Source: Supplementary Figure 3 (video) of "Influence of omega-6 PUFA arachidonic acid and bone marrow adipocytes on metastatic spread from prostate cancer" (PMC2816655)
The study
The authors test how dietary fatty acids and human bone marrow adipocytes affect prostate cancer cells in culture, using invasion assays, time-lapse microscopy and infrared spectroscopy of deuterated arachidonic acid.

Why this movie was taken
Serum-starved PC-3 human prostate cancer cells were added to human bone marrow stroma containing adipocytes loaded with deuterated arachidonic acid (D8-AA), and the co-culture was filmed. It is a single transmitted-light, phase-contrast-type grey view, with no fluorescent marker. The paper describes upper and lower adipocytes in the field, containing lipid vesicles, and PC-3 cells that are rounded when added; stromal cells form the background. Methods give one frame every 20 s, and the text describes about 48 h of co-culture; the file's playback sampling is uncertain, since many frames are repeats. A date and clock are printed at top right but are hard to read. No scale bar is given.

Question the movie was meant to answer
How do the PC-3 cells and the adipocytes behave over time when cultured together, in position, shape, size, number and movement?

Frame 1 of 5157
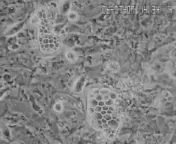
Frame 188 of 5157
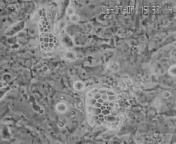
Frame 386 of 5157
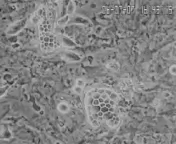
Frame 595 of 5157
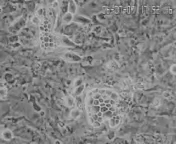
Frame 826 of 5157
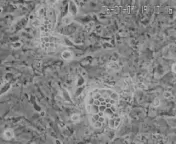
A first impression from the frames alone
When the upper adipocyte's droplets become sharp again, they are much smaller than at the start. Seen: in frame 1 this body is filled with large, crisp droplets. By 1618-2025 it holds a small cluster of fine droplets. At 3531-3697 the cell edge and droplets are sharp again, but the droplets remain small and occupy only one side of the outline. By 4119-5149 the body is nearly blank. My notes treated the reappearance at 3356 as evidence for a focus effect, but focus alone should restore droplet size as well as sharpness. Known: hormone-stimulated lipolysis can shrink or fragment droplets into microdroplets. Inference: this cell may really have remodelled or lost stored lipid over about 20 h while the lower adipocyte stayed packed. Rolling that exposes a different droplet population remains possible.

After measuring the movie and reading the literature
One marrow fat cell is left with smaller droplets
In one film of prostate cancer cells on human marrow fat cells, the fat droplets in part of one fat cell fade and come back about a quarter smaller in diameter, while the only other clear fat cell in view keeps its droplet size; the paper's own text and Figure 4A already show this loss.

Tests that would settle this, a z-stack, a lipid dye and a cancer-free culture, do not exist for this film. What follows concerns one lobe of one fat cell, 1 of 2 adipocytes in the only movie.

A marrow fat cell filmed with prostate cancer cells starts with its lower lobe packed with clear lipid droplets. The lobe separates from the upper part of the cell, its droplets become fine, nearly vanish around frames 3124-3250, and reappear by 3304. Are the returning droplets smaller, or is it all focus?

They are smaller, though not 'much' smaller. Between frames 10-300 and 3330-3620 median core diameter falls from 2.68 to 2.00 pixels (27). Boxes of equal size give 2.94 against 2.00, and droplets of matched contrast 2.43 against 1.91 (29). The lower adipocyte does not change (3.33 v 3.43 pixels; 27). Blur and contrast loss make measured droplets larger (21, 29), and digital shrinking reproduces the late value at about 0.7-0.75 of starting size (21). Decline precedes the fade (21).

Several results go the other way. Fewer droplets (18 to 10) cannot count as evidence of loss, because blur with lower contrast does the same and a same-size early box holds 10 (29). The few sharpest late droplets are only about 12% smaller (29). A large box weakens the change and removes it for the five largest objects (27). Two simpler detectors did not give a clear diameter change (14, 15). Focus is not matched: the rim is a bright halo early and dark late (16). The fade and return needs focus or rotation, so some droplets may be hidden. Smaller visible droplets are seen; lost total lipid is inferred, at about 60%.

The source paper already holds the finding. Figure 4A shows sharper frames of this cell: large vesicles at 50 min and 3 h 14, fine ones in the lower lobe at 12 h 31, and a few tiny ones at 43 h 17 (12, 13). The last panel probably lies beyond the file. The text describes the upper adipocyte shrinking and losing nearly all vesicles (23). All six figures were opened; the other five show other cells or assays (24, 25, 30-32).

The biology is ordinary for the field: prostate cancer cells raise glycerol release from marrow adipocytes (17), and droplets are smaller in adipocytes beside breast cancer spheroids (18). Lipolysis and causation by PC-3 cells are untested here. What remains is a measurement, the fade and return, and one disagreement: the lower adipocyte's droplets, said to become smaller, do not shrink in this file (27), one cell over about 29 hours against a claim extending to 48.

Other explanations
1. Rolling or rounding exposes a different droplet population while large ones lie out of plane, about 25%. For: outline and arrangement change, rim optics invert, droplets fade and return (16, 22). Against: decline already visible before the fade (21); only small vesicles there in Fig 4A at 43 h (13). Not excluded without a z-stack.
2. Pure focus change, about 7%. For: contrast halves (27), and blur with contrast loss reproduces the lower count (29). Against: they enlarge, not shrink, cores (21, 29), and the lower adipocyte stays constant (27). Gaussian blur is not true phase-contrast defocus.
3. Compression or segmentation artefact, about 8%. For: droplets 2-3 px wide; box choice matters (27, 29). Against: seen by eye (3, 22) and in sharper figure panels (12, 13).
4. Pinching of one adipocyte into two lobes sharing the droplets: the lobes separate around frames 1324-1765 (2). Explains fewer droplets in this lobe, not smaller ones; may operate together with lipid loss.

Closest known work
Nearest: PMC2816655 (source, opened): the same cell; destruction and vesicle loss reported, small vesicles shown in Fig 4A. Left as new: only the droplet measurement, the fade and return, and the unchanged lower adipocyte.
PMC5323121 (passages read): prostate cancer cells raise glycerol release from marrow adipocytes in transwell co-culture; bulk assay, no single-cell time course.
PMC7441622 (passages read): smaller lipid droplets in human adipocytes next to breast cancer mammospheres than in distal ones; fixed Oil Red O.
PMC9215173 (passages read): marrow biopsies with metastasis have more small adipocytes, and one sample has remodelled adipocytes with small polarised droplets; fixed tissue.
Not opened, seen as search results only: PMC5678101, PMC10363323, PMC12746635 (19, 11).

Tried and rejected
Scale-space blobs (14): diameters stuck at the 2-2.4 px scale step; spacing fell from 3.25 to about 2.75 px. Fixed-scale detection (15): floor at 3.2 px, barely sensitive to digital shrinkage, so its null on diameter is discounted; its count fall (18.5 to 6) is confounded by contrast. Large fixed box (27): includes body texture; reported as evidence against. Droplet count as support for loss: withdrawn, because blur with lower contrast reproduces it and a same-size early box holds as many (29). Frames after 4050: not measurable. Global registration (6) was inconsistent between patches after 3700, so no drift correction. Kymographs (7): gradual change; not used as a measurement.

